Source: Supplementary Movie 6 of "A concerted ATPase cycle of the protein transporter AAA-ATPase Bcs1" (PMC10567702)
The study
Bcs1 is a ring-shaped, seven-subunit ATPase of the inner mitochondrial membrane that moves a folded protein across it. The authors purify mouse Bcs1 made in Pichia yeast, reconstitute it densely into lipid membranes, adsorb these on mica and image single complexes in buffer by high-speed atomic force microscopy (HS-AFM) under different nucleotide conditions.

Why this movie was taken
It is a high-magnification view of the surface that faces the mitochondrial matrix, with ATP in the buffer (the exact concentration for this movie is not given). No cells and no fluorescent marker are present; colour shows surface height, dark brown low and white high. Single panel, 60 nm image size, 300 x 300 pixels, 1 frame per second, clock from 1 to 158 s, scale bar 10 nm. Fine horizontal streaks follow the scan lines; the black strips at the right and bottom edges contain no image data, probably left by frame alignment.

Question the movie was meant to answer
What do individual Bcs1 complexes, and the subunits within them, look like over time when ATP is available?

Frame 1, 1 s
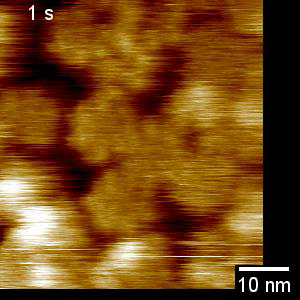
Bcs1 assembles as a ring of seven identical subunits, each with a membrane helix, a Bcs1-specific middle domain and a matrix-side AAA domain that binds and hydrolyses ATP. In mitochondria it carries the folded Rieske iron-sulphur protein from the matrix across the inner membrane, a late step in complex III assembly. Published structures show a matrix-facing cavity large enough for folded cargo in the apo and ADP states, and a contracted one with an ATP analogue. Here, without evident substrate, the movie asks whether ATP drives such changes in single rings, and whether subunits move together or one by one.

At 1 s the complexes are densely packed, their AAA faces forming rounded plateaus roughly 14-15 nm across, separated in places by deep gaps that are probably lipid or exposed support. The central complex is nearly flat-topped, slightly raised along one edge, with no clear central opening and no countable subunits. That would fit a contracted, nucleotide-bound ring, but a blunt tip or motion during the scan could also hide a cavity. One small pit may be a pore or a gap between neighbours. Much taller protrusions nearby could be differently seated or conformationally distinct complexes, or adsorbed protein. One frame cannot assign nucleotide states.

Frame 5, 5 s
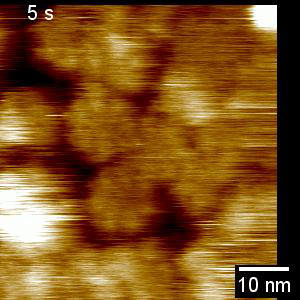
The packed Bcs1 rings hold their positions over these four seconds, and the central complex shows no opening or clear change of state. It stays a closed, rounded plateau in every scan. The slight rise along its outer edge is weaker by 4-5 s, but that is too close to scan-to-scan noise to call a subunit movement. A closed face that persists with ATP present fits rings dwelling in a contracted, nucleotide-bound state, although a cavity too narrow for the tip, or cycling faster than one scan, would look the same.

The small pit also stays in place, so it is more likely a lasting gap between neighbours or a stable depression than a brief pore opening.

The tall material is less steady. The neighbour beside the central ring gains a raised patch by 4-5 s, the protrusion below the lower ring subsides, and the tallest cluster broadens into one mass. Streaking there suggests mobile, loosely held protein, or complexes shifting height, so these changes cannot yet be tied to ATP hydrolysis.

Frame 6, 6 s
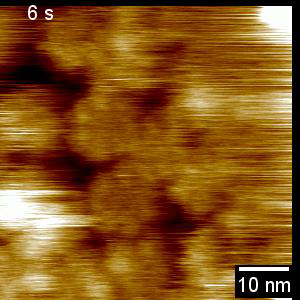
The Bcs1 lattice stays in place and the central ring remains closed, with a flat AAA face and no opening or distinct subunits. Another second without a visible cavity extends the dwell but does not identify the nucleotide. Bcs1's ATPase cycle could take longer than these few seconds, or a brief opening could fall between scan lines.

The raised patch on the central ring's neighbour persists, now more compact than elongated. Its survival makes a real raised feature likelier than a single-scan artefact, perhaps a lifted part of a ring or adsorbed protein. The small pit also remains. It looks slightly broader, but streaking is heavier on that side, so I would not call this a pore widening.

The tall material keeps fluctuating: the largest cluster shrinks, the high spot on the ring above it fades, and a small bump returns below the lower ring, where the trench looks shallower. Such quick, reversible changes suggest loosely held protein or tip-disturbed complexes more than an ATP-driven stroke.

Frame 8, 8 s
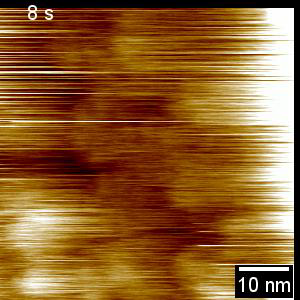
The Bcs1 rings show no conformational change I can trust over these two seconds. The central complex stays in place with a broad, closed AAA face, though by 8 s its outline is only partly traceable, so this extends its closed dwell only weakly.

The central ring and the one below it look lower, but they dim together as a very tall band appears along one side at 7 s and widens by 8 s. That band cuts across several complexes regardless of their boundaries, which argues against ATP-driven strokes in individual rings. Poor tip tracking, with height levelling skewed by the band, probably explains most of it, although loose protein or membrane moving in is possible.

The gaps beside the central ring blur, and the small pit and its neighbour's compact raised patch can no longer be distinguished. Their loss here says nothing about pore closure or a subunit dropping. The tall cluster still persists, less saturated than before.

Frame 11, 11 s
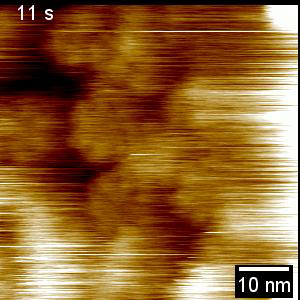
The Bcs1 rings come through the disturbed scans with their packing intact. At 9 s most outlines are lost, but by 10-11 s the central complex, its neighbours above and below, and the deep gaps beside them return in the same places. This supports the earlier view that the shared dimming came from poor tracking, not from rings dropping together or leaving the membrane.

The central AAA face is again a rounded plateau without a central opening or separable subunits. It looks closed before and after the disturbance, but an excursion around 7-9 s would have been missed, so this is not proof of one unbroken dwell. A hollow at its edge, facing the tall neighbour, was already faintly present at 8 s. Its position suggests a gap between complexes more than a newly opened cavity.

The tall side band recedes unevenly by 11 s, leaving a raised neighbour, while streaky tall material spreads below. Mobile protein or unstable tip contact could explain this, and nothing ties it to ATP hydrolysis.

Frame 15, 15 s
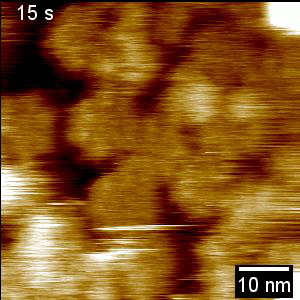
The Bcs1 rings keep their positions and their closed AAA faces as the tall side band withdraws, mostly between 13 and 14 s, uncovering complexes it had hidden. The compact raised patch on the central ring's neighbour and the small pit beside it both return by 13 s and sharpen through 15 s. Their survival shows that earlier they were masked, not lost, and makes a lasting height difference likelier than a brief ATP-driven excursion. A smaller bump now stands beside the patch. At roughly 6-8 nm across, these features are smaller than a whole ring, so they could be displaced parts of a ring or bound protein.

The hollow at the central ring's edge joins the groove between neighbours, supporting a gap, not a cavity. The central face still has no opening, only a slightly higher outer edge. The complex above is uneven, with a raised side and a shallow dip that could be a boundary or a partial opening. Streaky tall protein persists near the lower ring.

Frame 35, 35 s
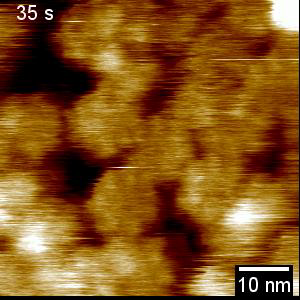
The lower Bcs1 ring now switches as a whole, twice. At 17-18 s and again at 30-31 s its flat AAA face becomes a taller, narrower ring with a shallow central dip, then flattens again. In the study's other movies, nucleotide-free rings look dipped and ATPγS-bound ones look like flat plateaus. The flat face is therefore probably the ATP-bound dwell, and the raised ring a brief ADP-bound or empty state after hydrolysis, though nothing here reports nucleotide.

At 30 s the first scan lines over this ring are still low and the later ones high; at 31 s the order reverses. Most of the chord changes height between neighbouring lines, a few milliseconds apart, while adjacent complexes do not. That fits subunits moving together, but one line samples only part of the ring. The second excursion probably lasts about a second. A complex near the edge of the array also shows a dipped ring at 24 s only, so rings switch on their own timing.

The neighbour's compact patch behaves differently. It stays up through 30 s, fades at 31 s and is nearly level at 35 s, which ends the long dwell seen before. Off-centre and without a dip, it could be bound protein or a tilted complex. The central ring stays closed, the small pit persists, and the mound past the lower ring grows until 35 s.

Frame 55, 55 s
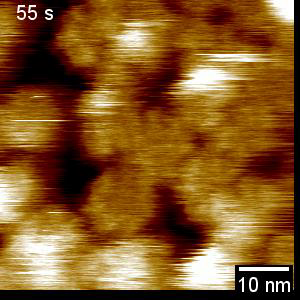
A Bcs1 complex near the edge of the array shows the raised, dipped ring again at 36 s and is level by 37 s, while the lower ring stays flat throughout. Rings sharing the same ATP therefore still switch independently, and the raised form remains short beside the flat dwell.

The neighbour's patch follows a different course. It reappears weakly at 36 s, is strong by 38 s, and by 42 s its high spot lies about 6 nm farther from the small pit, where it stays through 55 s. So its levelling at 35 s was a pause, not a settled end state. A patch that relocates and persists for over ten seconds does not look like the brief, centred whole-ring switch. Bound protein hopping or a tilted complex seems likelier than subunits lifting in turn, but the subunits are not resolved.

The mound past the lower ring flattens between 38 and 42 s, then tall material spreads over it by 52 s and largely withdraws by 55 s, which looks like mobile protein. The complex above the central ring is raised at 45-46 s, fades by 48 s, then rises again by 54-55 s.

The central ring shows no opening. From 54 s it carries a streaky raised edge, which needs confirming.

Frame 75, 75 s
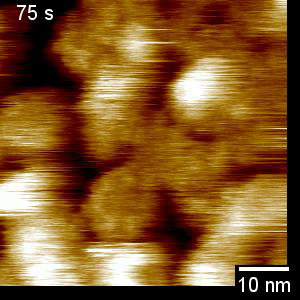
Bcs1 complexes continue to carry raised areas one at a time, and the central ring now joins in. Its raised edge, doubtful at 55 s, is present in every later view and by 75 s spreads toward the complex above. A dwell of about 20 s on one side of the face makes a scan error unlikely. It also differs from the lower ring's earlier switches, which raised the whole face for a second or two. Tilting or protein lodged between the two complexes would explain it at least as well as a few subunits lifting.

Across the deep gap, another complex is level at 58 s, carries a high spot from 62 to 72 s, and is nearly level again by 75 s, while the central edge stays up. The neighbour's patch instead flattens at 63-65 s, returns by 66-67 s and is compact at 75 s. These changes are local and unsynchronised, but their off-centre shape and long dwells mean they need not follow the ATPase cycle.

The lower ring stays level throughout; its rim looks faintly higher than its centre at 75 s, too weak to call an opening. With no visible switch in these 20 s, its flat, probably ATP-bound dwell is long, though a switch shorter than the one-second scan would be missed. The streaky tall protein beyond it spreads and partly recedes, as mobile material would.

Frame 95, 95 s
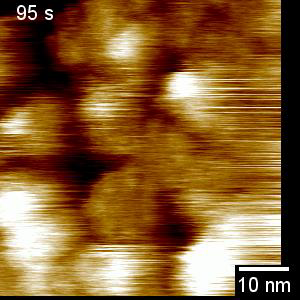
The lower Bcs1 ring switches twice more, at 83 s and 90 s, each time for a single scan and flat again in the next. At both times its whole AAA face rises and becomes rounder and narrower. The central dip is clear at 90 s and barely visible at 83 s. The complexes around it do not rise with it, so this is one heptamer acting alone, probably passing briefly from the ATP-bound to an ADP-bound or empty form and back. The 7 s between the events is near the roughly 10 s expected for seven ATP at about 42 per heptamer per minute, a rate measured for mouse Bcs1 in solution (PMC11143374). Two intervals cannot establish a period.

Other raised areas stay local and last longer. The central ring's broad raised edge narrows unevenly to a small outer spot by 92-95 s. The complex above loses its high spot between 83 and 88 s and regains it by 91-92 s, while the complex across the deep gap rises from about 82 s and ends with a compact spot on one side. The neighbour's patch stays up throughout. Bound protein or tilt remains the simpler reading of these.

The small pit broadens by 85 s, then is lost among streaks. Across the gap beside the lower ring, tall material spreads and, from 88 s, rises steeply. Being wider than one ring, it is probably mobile protein or lifting membrane.

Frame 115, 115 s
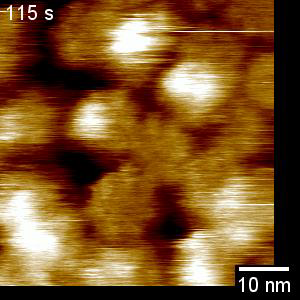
The lower Bcs1 ring returns to a long flat dwell, with no switch in these 20 s, while several neighbours hold raised patches. Its closed face fits the ATP-bound form that active Bcs1 mostly occupies in cryo-EM (PMC11143374), although a switch shorter than a scan could be missed.

The central ring's small outer spot becomes a compact, taller patch by about 98-102 s and persists to 115 s, while the rest of its AAA face remains low, with no central opening. The patch is roughly 7 nm across, off-centre, and higher than the lower ring stood in its raised form. Bound protein or a tilted complex is therefore more likely than one or a few subunits making an ordinary ATPase step. The complex above gains a broader high patch from about 104-105 s. The neighbour's patch weakens at 102 s, elongates away from its original spot at 108 s, then re-forms and covers much of its face by 115 s, as a mobile object might.

Beside the lower ring, the tall mass collapses within about 3 s and leaves smaller, shifting protrusions, supporting mobile protein. The small pit returns from 102 s where complexes meet, so streaks had masked it, which again favours a gap.

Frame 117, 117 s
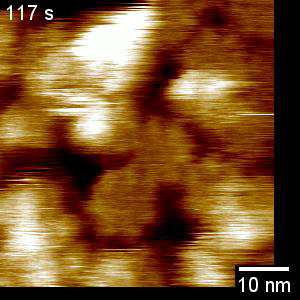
Tall, mobile material now overruns part of the Bcs1 array while the rings around it hold position. At 116 s a tall band, cut off abruptly at one scan line, lies beyond the complex above the central ring. By 117 s a slanted mass covers that complex and streaky material fills the deep gap below it, reaching the central ring's upper edge. Spreading over both ring and gap within about a second fits loose protein or lifting membrane, possibly dragged by the tip, better than a AAA-domain stroke. It resembles the disturbance at 7-9 s but is more local.

The central ring keeps its compact outer patch throughout, extending that raised dwell, and the lower ring stays closed and level. The neighbour's patch elongates at 116 s, then becomes thinner and lower by 117 s. One or more subunits settling could explain this, but it shares scan lines with the disturbed region, where height levelling may be skewed, so I would not count it as a conformational step yet.

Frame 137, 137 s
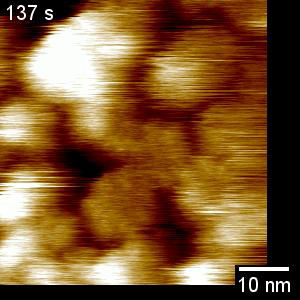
The lower Bcs1 ring switches again at 134 s, in one scan: its whole AAA face rises into a rounded ring with a central dip and is flat by 135 s. The form matches its earlier switches and the complexes beside it do not rise with it. A single heptamer probably leaves the ATP-bound form for about a second or less and rebinds ATP. In the long flat dwell before this, its edge shows small scallops, which hint at separate subunits without allowing a count.

The neighbour's patch moves in a less orderly way. It breaks into streaks at 125-126 s, reappears at 127 s as a tall round spot roughly 5 nm nearer the central ring, moves back by about 131 s, jumps near again for one scan at 136 s, and is a broad, lower dome at 137 s. Repeated jumps between two sites, with streaking, suggest mobile bound protein or a complex rocking under the tip more than subunits firing in turn. The small pit is a slit when the patch is away and a small round hole at 127-130 s, consistent with a gap shaped by its neighbours.

The streaky material in the gap below partly clears by 120 s, but the mass over the complex above persists, so my loose-material reading now needs a bound or raised component. The central ring's patch fuses with it and is narrower by 137 s. The complex across the deep gap rises by 134 s.

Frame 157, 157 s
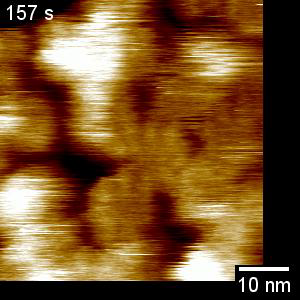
The lower Bcs1 ring stays flat through these 20 s, back in its long, probably ATP-bound dwell, while raised patches on its neighbours keep moving and the packing holds near the end of the recording.

The neighbour's dome sharpens by 140 s, stretches away from the central ring at 143-144 s, then stays roughly 7-8 nm from its 140 s position through 157 s. Bound protein moving across the AAA face, or onto the adjoining complex, explains so large a shift better than one set of subunits settling as another lifts.

The central ring's outer patch vanishes for one scan at 146 s, exposing a level, closed face, and is back by 147 s. It is low again at 150 s, and tall, streaky and joined to the mass above at 157 s. A whole ring entering the raised form would show a centred ring with a dip, which this does not. Above, the tall mass becomes compact, with a broader plateau exposed around it from about 147 s, supporting bound protein or a raised part on a complex over a free-moving sheet.

The mound past the lower ring is lower by 140 s. No face shows a clear central cavity or countable subunits in this interval, so a link between these patches and ATP turnover remains inference.

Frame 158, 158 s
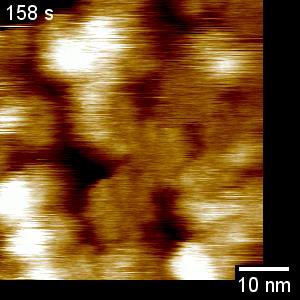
The Bcs1 rings end the recording in the same packing, with the lower ring level and closed and the patches on its neighbours still fluctuating. Over this last second the central ring's outer patch drops from tall and streaky to a modest raised edge, only faintly joined to the mass above, which has itself narrowed. The neighbour's high area shrinks to a compact spot. Bound protein shifting could do this, but a one-second change is within the flicker of these patches, so I would not call it a step.

Across the gap beside the lower ring, the streaky material resolves into two separate rounded protrusions. Their similar size hints at discrete complexes or bound molecules, not one sheet of lifting membrane.

The small pit persists as a slit. Over 158 s the lower ring switched to the raised, dipped form five times, in 7 of 158 scans, and returned to flat each time. That share is close to the roughly 5% of particles found in the ADP or empty form by cryo-EM during active hydrolysis (PMC11143374), which supports the flat face as the ATP-bound dwell. The whole-ring switch is the best candidate here for an ATPase step; the patches are not. Other nucleotide conditions would still be needed to prove the link.

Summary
Bcs1 is a seven-subunit ATPase ring whose matrix-side AAA domains bind and hydrolyse ATP; in mitochondria it carries the folded Rieske protein across the inner membrane. Here, dense rings present that face with ATP and no evident substrate. Their packing holds for 158 s, and most faces are flat, closed plateaus about 13-15 nm wide.

The main event is a whole-ring switch. The lower ring rises into a taller, narrower ring with a shallow central dip at 17-18, 30-31, 83, 90 and 134 s, and is flat again within one to two seconds. A complex near the array edge does the same at 24 and 36 s. Rings switch on their own timing.

A tall band hides much of the array at 7-9 s, but the same rings reappear by 10-11 s. Other complexes carry off-centre patches that last for tens of seconds and move: the neighbour's levels at 35 s, returns and later relocates, and the central ring's appears at 54 s, is compact by 98-102 s and vanishes for one scan at 146 s. At 117 s a tall mass covers the complex above and partly stays. Bound protein or tilting probably explains these.

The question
The movie largely answers this for single complexes. With ATP they spend most of the time flat and closed (lower ring at 1, 55, 117 and 158 s) and flip briefly into a dipped ring. The study's apo movie shows dipped rings and its ATPγS movie flat plateaus, so flat is probably ATP-bound and the raised ring ADP-bound or empty. The lower ring is raised in 7 of 158 scans, near the roughly 5% of particles in the ADP or empty form by cryo-EM during hydrolysis (PMC11143374).

Subunits cannot be counted in single frames. Averaging the flat scans brings out scallops about 51 degrees apart on the lower ring, the spacing expected for seven, reproduced when alternate scans are averaged separately. The raised face comes up as a whole, and at 30 and 31 s most of the scanned chord changes height between neighbouring lines, about 3 ms apart. This favours subunits moving together, as cryo-EM also suggests (PMC11143374), but the tip never sees all seven at once.

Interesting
First, five switches in 158 s is about two a minute. Mouse Bcs1 hydrolyses about 42 ATP per heptamer per minute in solution (PMC11143374), or six rounds a minute if all seven fire together. The tip crosses this ring for only about a fifth of each scan, so short switches would be missed; conditions may also differ. The count is firm, the shortfall's cause is not. Repeated line scans across one ring, at several ATP levels, would test this.

Second, the neighbour's patch ends roughly 7-9 nm farther from the small pit than it began (1 versus 158 s), and stands higher than the raised ring. The relocation is clear; protein hopping, even onto the adjoining complex, is likelier than subunit lifting. Sparser, washed rings and a hydrolysis-dead mutant could separate these.

Third, the tall mass arriving at 117 s remains at 158 s, and the deep gap beside it looks shallower than at 1-55 s. Protein may bind there or lift a complex; confidence is low. Varying tip force and adding purified Rieske protein would test tip effects and binding.

